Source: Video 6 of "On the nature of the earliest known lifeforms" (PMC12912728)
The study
The authors convert a Gram-positive bacterium, Exiguobacterium strain Molly, into protoplasts that lack a cell wall (called EM-P), grow them in salty medium meant to resemble coastal waters of the early Earth, follow their life cycle by microscopy, and compare their shapes with published images of Archaean microfossils.

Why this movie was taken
It is one of a group of movies following live EM-P cells during their life cycle. EM-P was grown in half-strength tryptic soy broth with 7% (w/v) Dead Sea Salt at 30 °C. The movie is a single greyscale panel that looks like phase contrast, the paper's routine light-microscopy method; no fluorescent marker is evident, so grey levels and bright halos reflect optical properties and focus, not a specific label. No clock is printed and the frame interval is not stated; many of the file's frames are repeats (about 145 of 725 are distinct). The caption gives the scale bar as 5 mm, presumably a misprint for 5 µm.

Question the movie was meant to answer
What, if anything, changes in EM-P cells, their contents and their immediate surroundings over the recording?

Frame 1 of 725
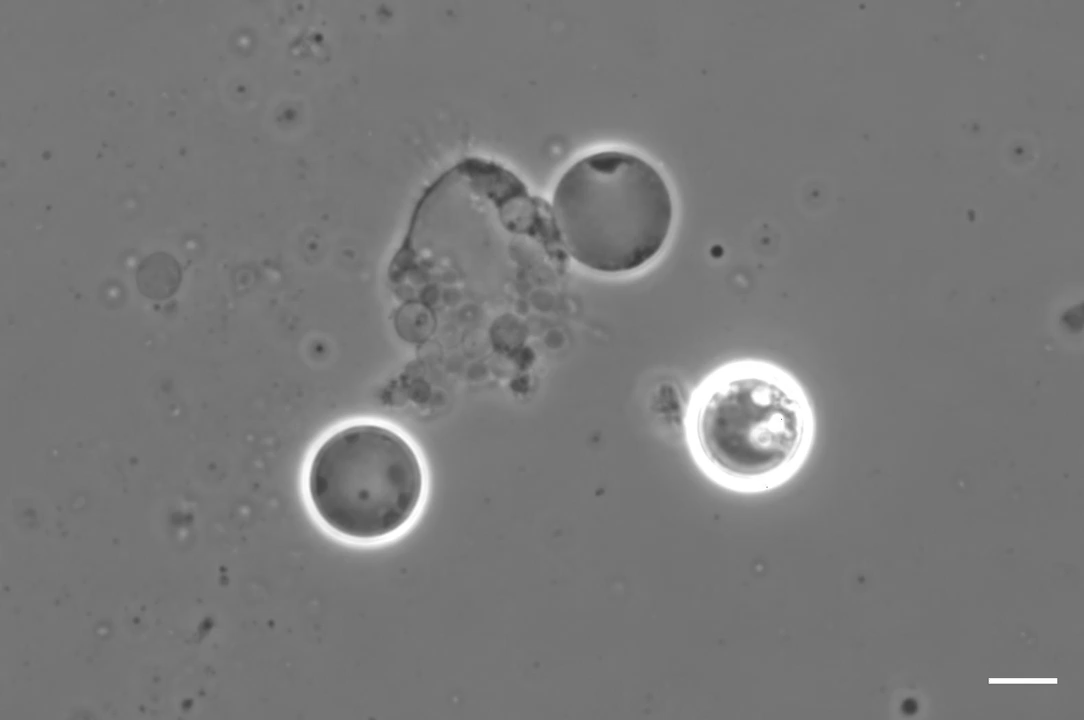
EM-P is a bacterium stripped of its wall, so a lipid membrane alone separates cytoplasm from brine. With no peptidoglycan to resist turgor or set a rod shape, membrane tension and osmotic balance determine its form. In related EM-P work, hollow vesicles form by inward folding of the membrane, tiny daughter cells bud into them, and rupture of the cell or vesicle frees the daughters (PMC10963365). The recording asks whether these cells, their contents and surroundings change in this way.

The cells are at different stages. Three are intact spheres, about 7 to 9 µm across if the bar is 5 µm. Two have a large, uniform lumen with dense patches against the membrane, probably cytoplasm pushed aside by a big internal vacuole. The third holds strongly refractile inclusions, perhaps vesicles, although focus may exaggerate their contrast.

Between the spheres lies a cell that has already opened: a thin membrane arc, thickened by dense cytoplasm, encloses a pale space and gives way on one side to a cluster of vesicles of many sizes, some with dark granules. The vesicles are probably intracellular vesicles exposed by the rupture; if there are offspring, the granules inside them are better candidates than the pale vesicles themselves, as in Listeria L-forms, where the small inner vesicles are the viable ones (PMC5123018). Whether the remaining spheres will hold or rupture is the open question.

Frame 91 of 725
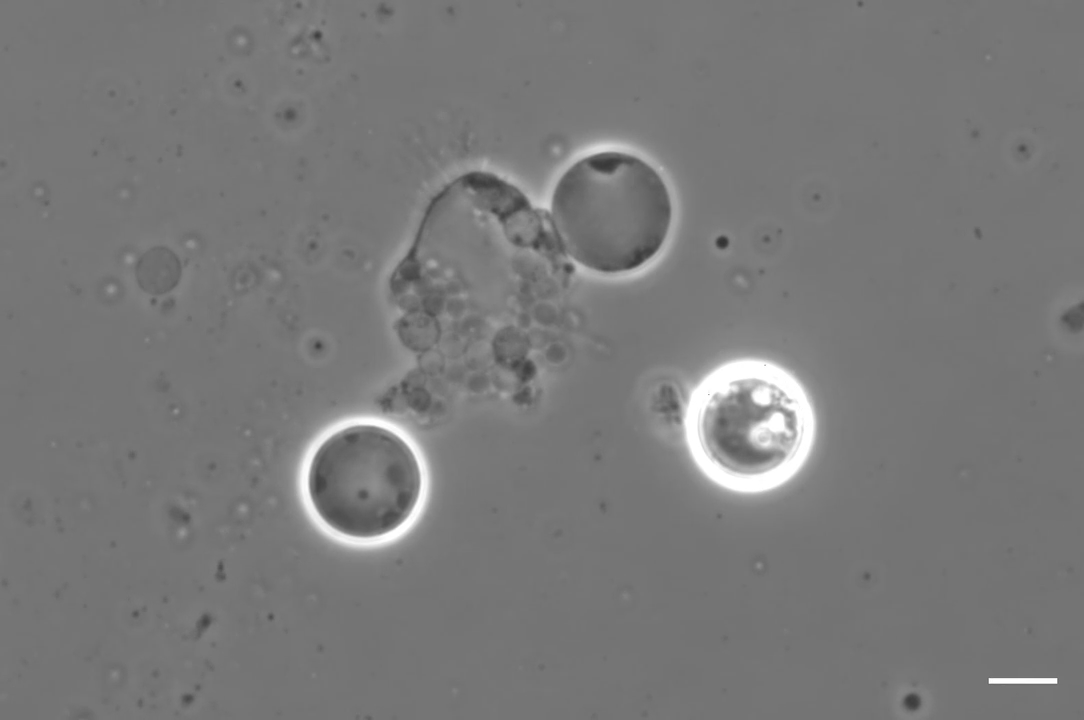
The opened cell is creeping as a whole toward its open side, with no new burst. The membrane arc with its dense cytoplasm moves about 1 µm, and the dense clump at the far end of the vesicle mass moves almost as far, about 0.9 µm, so the remnant is mostly carried along and hardly compacted. The vesicle cluster nearest the other intact cell moves less, about 0.6 µm, which suggests some hold there. The three intact spheres shift by less than 0.1 µm, so this is not drift of the whole field.

Fine threads outside the arc are now more exposed where the membrane has moved away. They are probably membrane tethers left at points stuck to the glass or neighbouring material, though extracellular strands are possible. Because front and rear travel together, an outside push such as slow local flow, or a pull at the leading side, explains the motion better than shrinkage of the envelope; nothing here reports the force.

The larger vesicles remain recognisable and clustered. Inside the largest shoulder vesicle, about 2.8 µm across, a dark granule leaves the middle and reaches the wall, so its contents are mobile and its lumen is probably fluid. The intact cells keep their size and internal pattern, indicating that their membranes are holding.

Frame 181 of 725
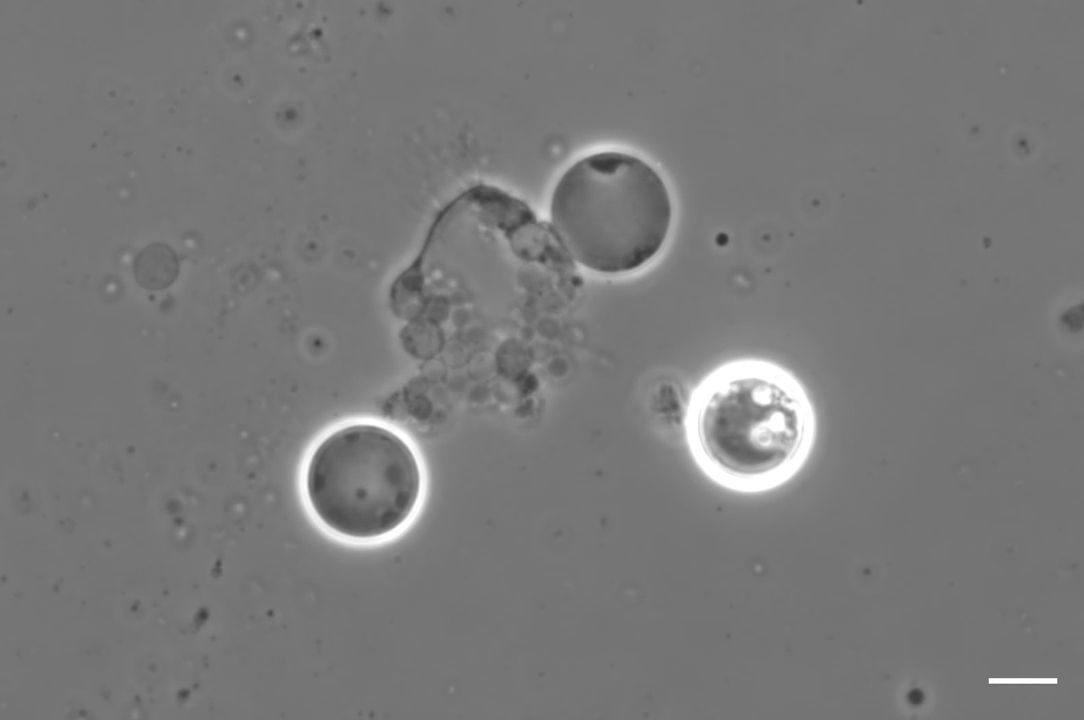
The opened cell keeps moving toward its open side, and its envelope is now deforming as well as shifting. The crown of the membrane arc moves another micron at the same gradual pace. It changes from a smooth dome to a blunt peak with a straighter flank on the side away from the touching sphere. A slack membrane held at a few points while the rest moves on would probably look like this, and the threads persisting outside the peak fit such anchoring. Anchoring explains the shape, but the drive is still open, because flow acting on a partly tethered body would deform it in the same way.

The vesicles travel with the envelope. The dense clump at the leading end again keeps pace with the crown, at about 1 µm, while the cluster nearest the other intact cell advances only about 0.6 µm. The remnant is therefore beginning to pivot about that corner, without clear overall compaction. The large vesicles remain round and distinct, suggesting that each keeps its own sealed membrane; whether they hold viable offspring remains unknown.

The three intact cells hold their size and contents, even the one in contact with the passing membrane, so the disruption has not spread to it.

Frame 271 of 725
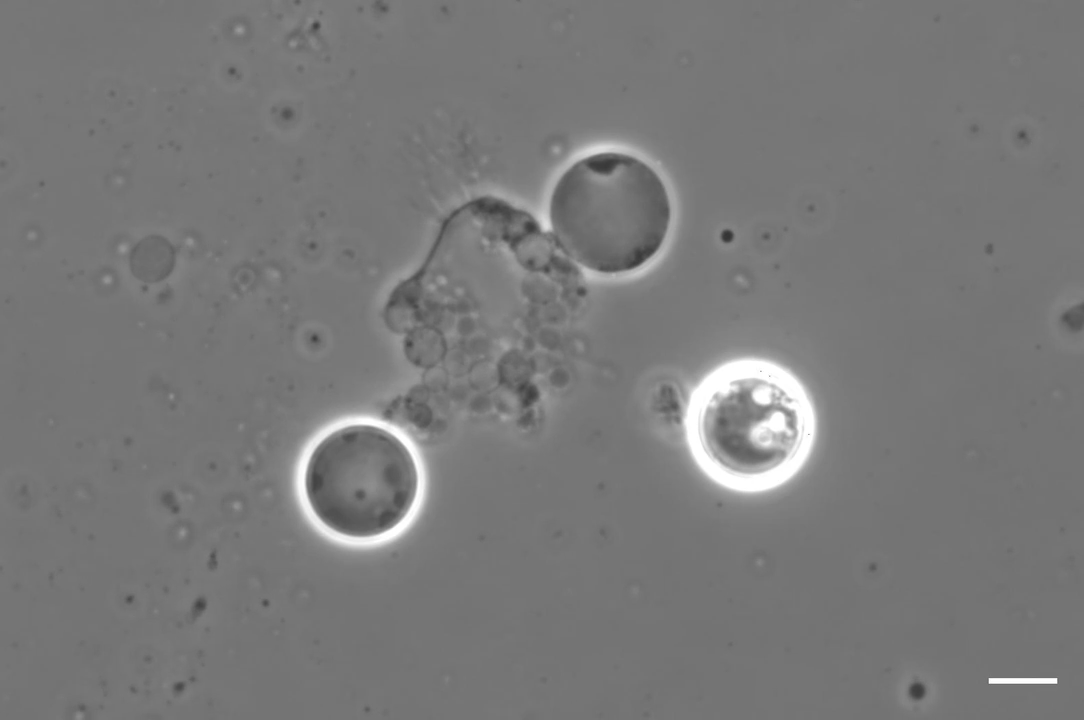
The opened cell is still moving gradually, its slack membrane is bending between points of attachment, and its vesicles are rearranging. Crown and shoulder cytoplasm both advance about 1 µm toward the open side and draw slightly apart, so the remnant widens across its path. The flank between them goes from nearly straight to slightly concave, as an unpressurised membrane would if tension and local adhesion set its shape. The threads beyond the crown lengthen into view as it withdraws, supporting tethers or retraction fibres, though their composition is unknown.

At the shoulder, two adjoining pale compartments separated by a curved boundary give way to one round vesicle about 2 µm across. The boundary straightens, fades and is gone by the end of the interval, with no focus jump. They may have fused, or one may have rounded up as its neighbour slipped behind it; phase contrast cannot decide.

Many loose bodies, including a free vesicle on the far side, drift the opposite way, so one uniform current is not carrying everything. Flow that differs with depth remains possible. Pull from within the remnant is not favoured, because its leading clump still moves about 0.8 µm. The three intact cells hold their size and contents.

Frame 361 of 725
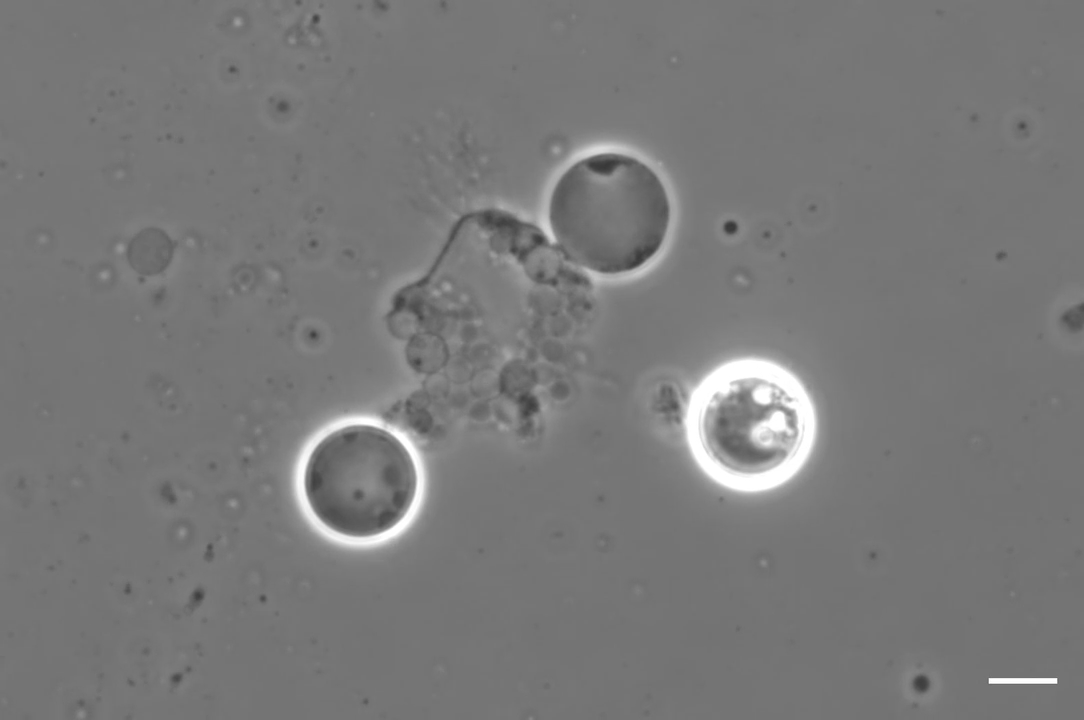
The opened cell's remnant is still moving, but now clearly unevenly, suggesting that its parts are held differently. The crown and the vesicle-laden flank beside the touching cell slide just over 1 µm toward the open side, steadily and without a jump. The free shoulder and the large vesicle below it move less than half as far. The membrane between crown and shoulder therefore shortens and bends more sharply, as expected of a slack sheet.

The vesicles on the shoulder side lead down to a cluster that lies against another intact cell and moves least, about 0.4 µm, so crowding or adhesion there probably resists the motion. The vesicles on the other side of the opening advance about 0.9 µm and the dense clump at the leading end about 0.8 µm, so the remnant swings about its held corner rather than drawing in toward a fixed base.

Loose particles still drift the opposite way, again arguing against a single uniform current. In the largest shoulder vesicle the dark granule travels about 1 µm along the wall, so its contents stay mobile inside a closed membrane. The larger vesicles stay separate, and the three intact cells keep their size and contents, so no release or new rupture is evident.

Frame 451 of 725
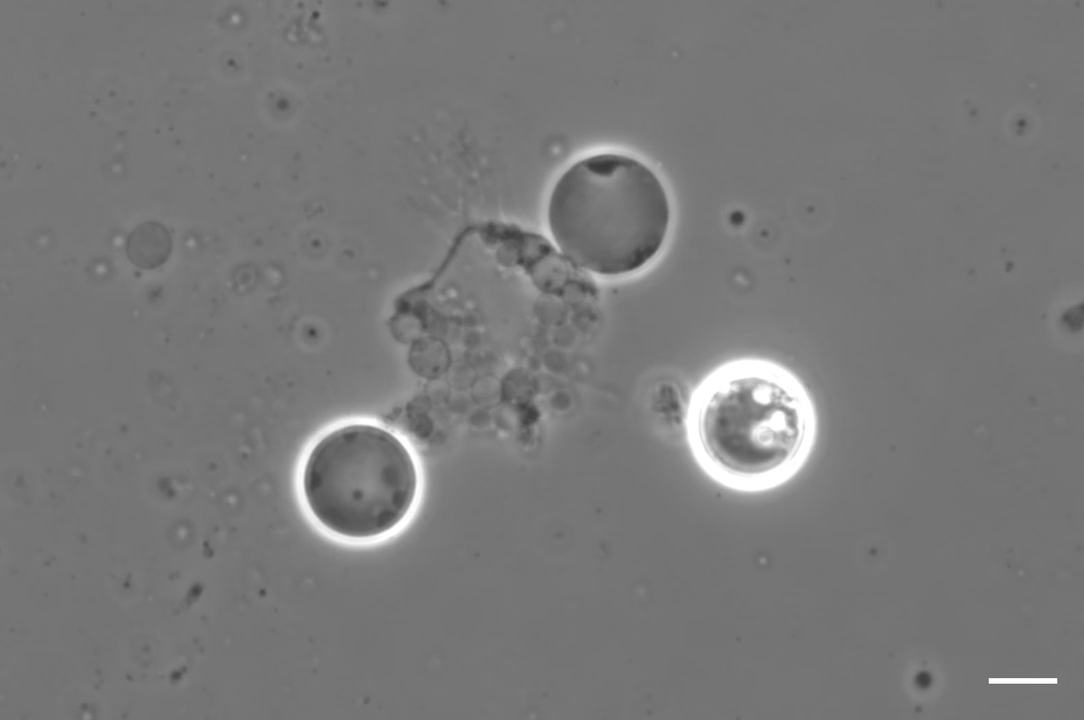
The opened cell keeps moving at much the same slow, steady pace, and again its free shoulder lags. The crown and the vesicles beside the touching cell slide about 0.9 µm toward the open side, the dense clump at the leading end about 0.6 µm and the shoulder cytoplasm roughly half as far as the crown, while the cluster against the other intact cell moves only 0.3 µm. This repeated gradient across the remnant strengthens the case for local anchoring at that corner. The enclosed pale space becomes shallower, and the dense cytoplasm stays attached to the moving membrane.

Short, fine threads now stand out directly above the crown, some apparently reaching the membrane. That supports tethers pulled from sticking points over extracellular strands that merely lie nearby, although phase contrast cannot show what they are made of.

The larger vesicles keep their outlines while being carried along, so their membranes probably remain sealed. The granule in the largest shoulder vesicle moves on round the wall by about another micron, which fits a particle loose in a fluid lumen, although slow rolling of the vesicle would look similar. The larger vesicles show no clear growth or escape. The three intact cells also hold their size and contents; even prolonged contact with the remnant has not destabilised its neighbour.

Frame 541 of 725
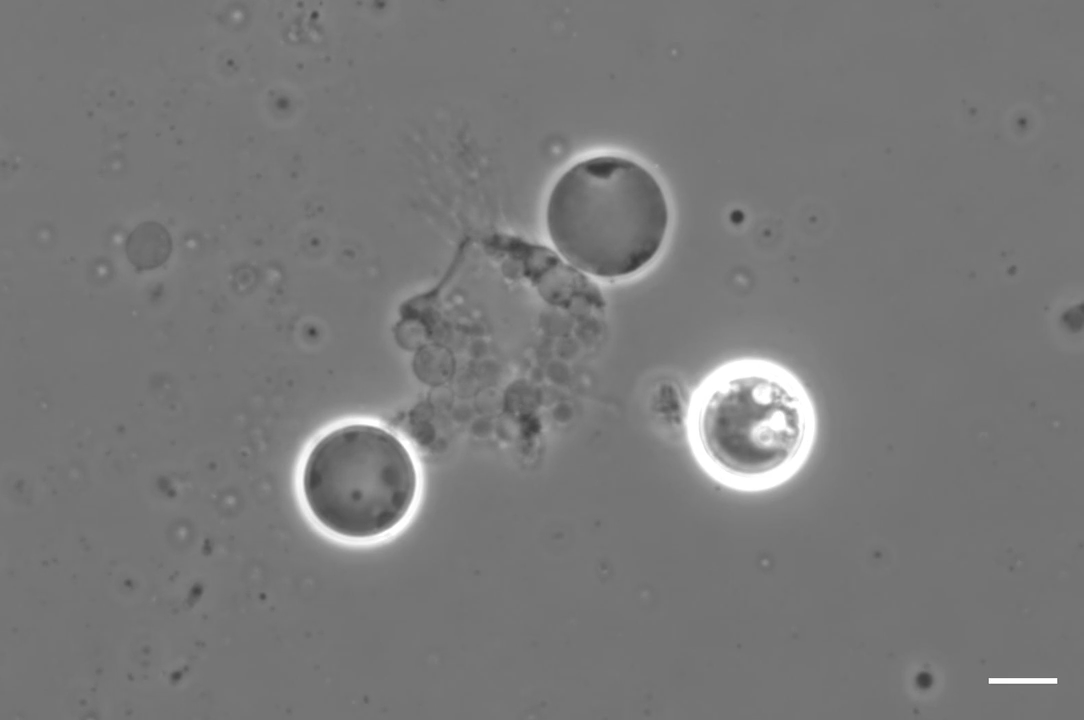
The opened cell's remnant continues its slow, steady movement, with no jump or fresh burst. The crown and the vesicles beside the touching cell again slide nearly 1 µm toward the open side, the shoulder cytoplasm about 0.7 µm and the large vesicle below it somewhat less. The membrane between crown and shoulder keeps shortening and bowing inward, as expected of a slack sheet that resists unevenly. The dense clump at the leading end advances almost as far as the crown, about 0.9 µm, whereas the cluster against the other intact cell moves less than 0.3 µm. The remnant is therefore still swinging forward about that corner, which is consistent with anchoring there.

The fan of threads stays behind as the crown withdraws, further supporting retraction tethers fixed at their outer ends.

The touching intact cell has itself shifted about 0.2 µm the same way, while the other two stay still. The remnant may adhere to it and drag it slightly, or both may be moved by the same local flow. It remains round with its dense patches in place, so its membrane is holding. The vesicles still look separate and show no clear growth, fusion or release.

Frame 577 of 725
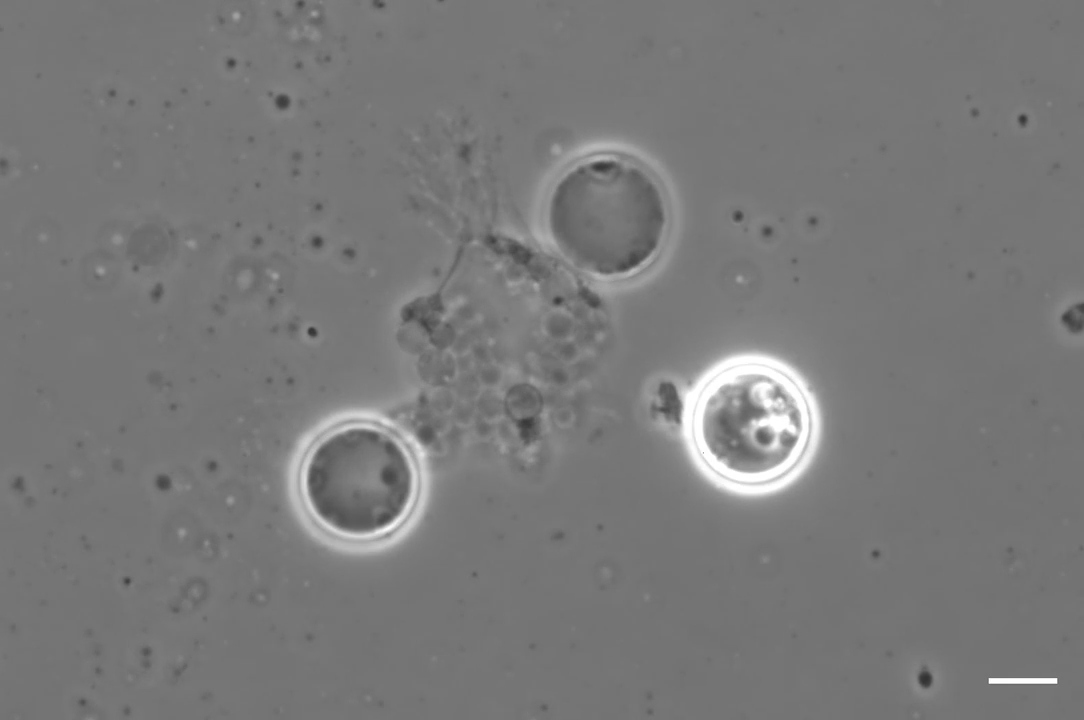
The opened cell moves only another 0.2 to 0.3 µm over this short interval, in keeping with its earlier pace, and the changes in appearance come mainly from a gradual focus shift that affects cells and loose particles across the field together. The apparent slight narrowing of the intact cells, their doubled halos and the darker inclusion in the refractile cell are therefore not evidence of shrinkage or remodelling; all three remain round and closed.

The new plane does show how the remnant is built. Many small vesicles are packed side by side like foam across the opening, and one larger vesicle beside a dense clump now has a thin, complete outline, strengthening the case that these are sealed compartments rather than crumpled membrane. Vesicles beside the touching cell fade at this plane, so the remnant has depth.

The threads sharpen into a fan converging on the crown, as expected of tethers pulled toward one point. Many loose particles sharpen with them, so the fan's outer ends may lie near the glass, though its composition remains unknown.

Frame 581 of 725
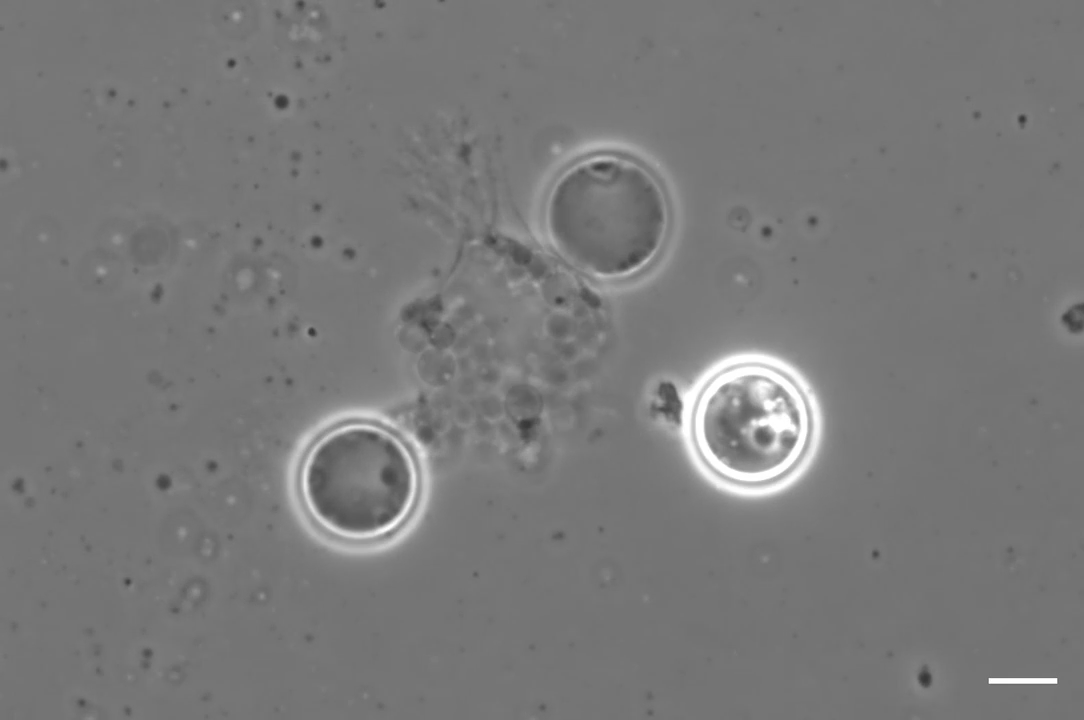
The system does not visibly change over these few frames; the plane of focus does. A small free body beside the touching intact cell goes from a compact dark particle about 0.8 µm across to a pale ring with a tiny dark point, which could suggest swelling or loss of contents. The better reading is that it lies at a different depth from its two near neighbours: it was already losing contrast as they sharpened, and it changes in the same step in which the whole field refocuses. There is therefore no evidence here that a membrane leaked or burst.

The opened cell shows no resolvable further movement. The outlined vesicle beside the dense clump blurs, while a shoulder vesicle and a pale, granule-bearing vesicle near the touching cell sharpen, showing that compartments are stacked in depth. Threads now also trace past the touching cell toward the remnant's edge, suggesting attachments beyond the crown. The three intact cells stay closed; their altered halos and inclusions follow focus.

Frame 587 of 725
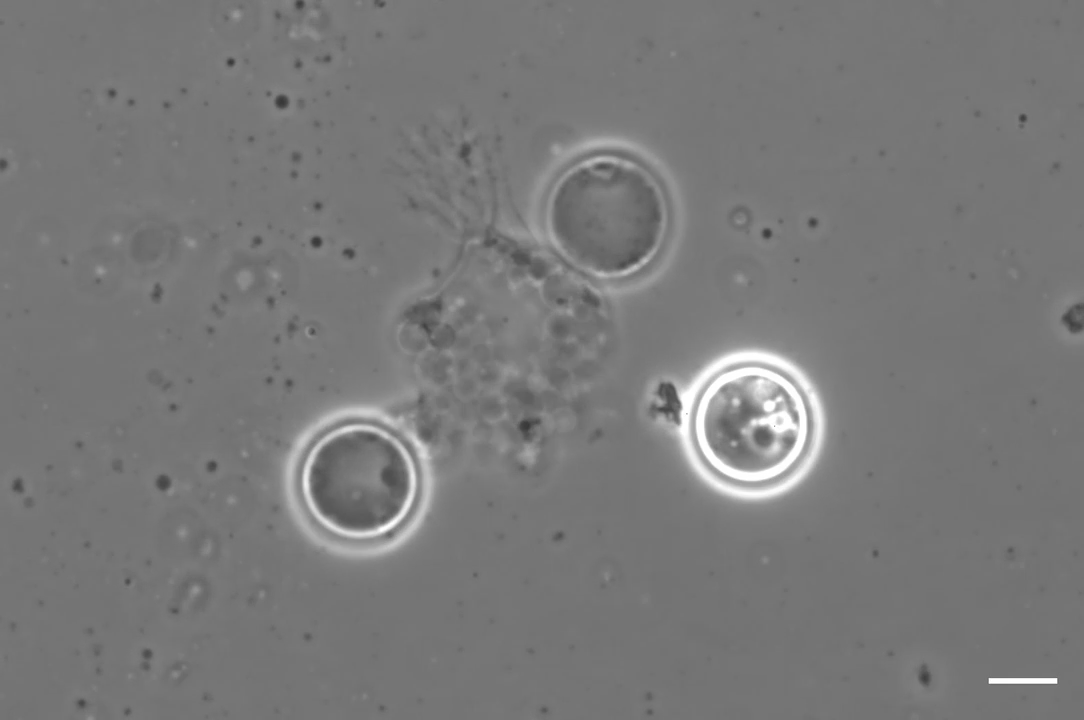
The opened cell has probably lost nothing, although one of its larger vesicles drops out of sight. The compartment beside the dense clump, about 2.5 µm across and still a round disc just before, becomes an irregular smear, and the clump takes on a new shape with a side arm. Rupture of a thin membrane could do this, but the change comes in a single step with the largest focus shift of the recording: halos widen round all three intact cells, a shoulder vesicle fades and glass-level particles sharpen together. The vesicle has most likely passed out of the focal plane.

The free body beside the touching cell brightens at its centre, and a second compact body on the shoulder side now looks like a small pale ring with a granule. Both changes are what dense particles do when focus moves past them, while dark neighbours at the new depth stay compact, so neither shows leakage or swelling.

The granule-bearing vesicle near the touching cell keeps its outline. The envelope barely moves, and the three intact cells stay closed.

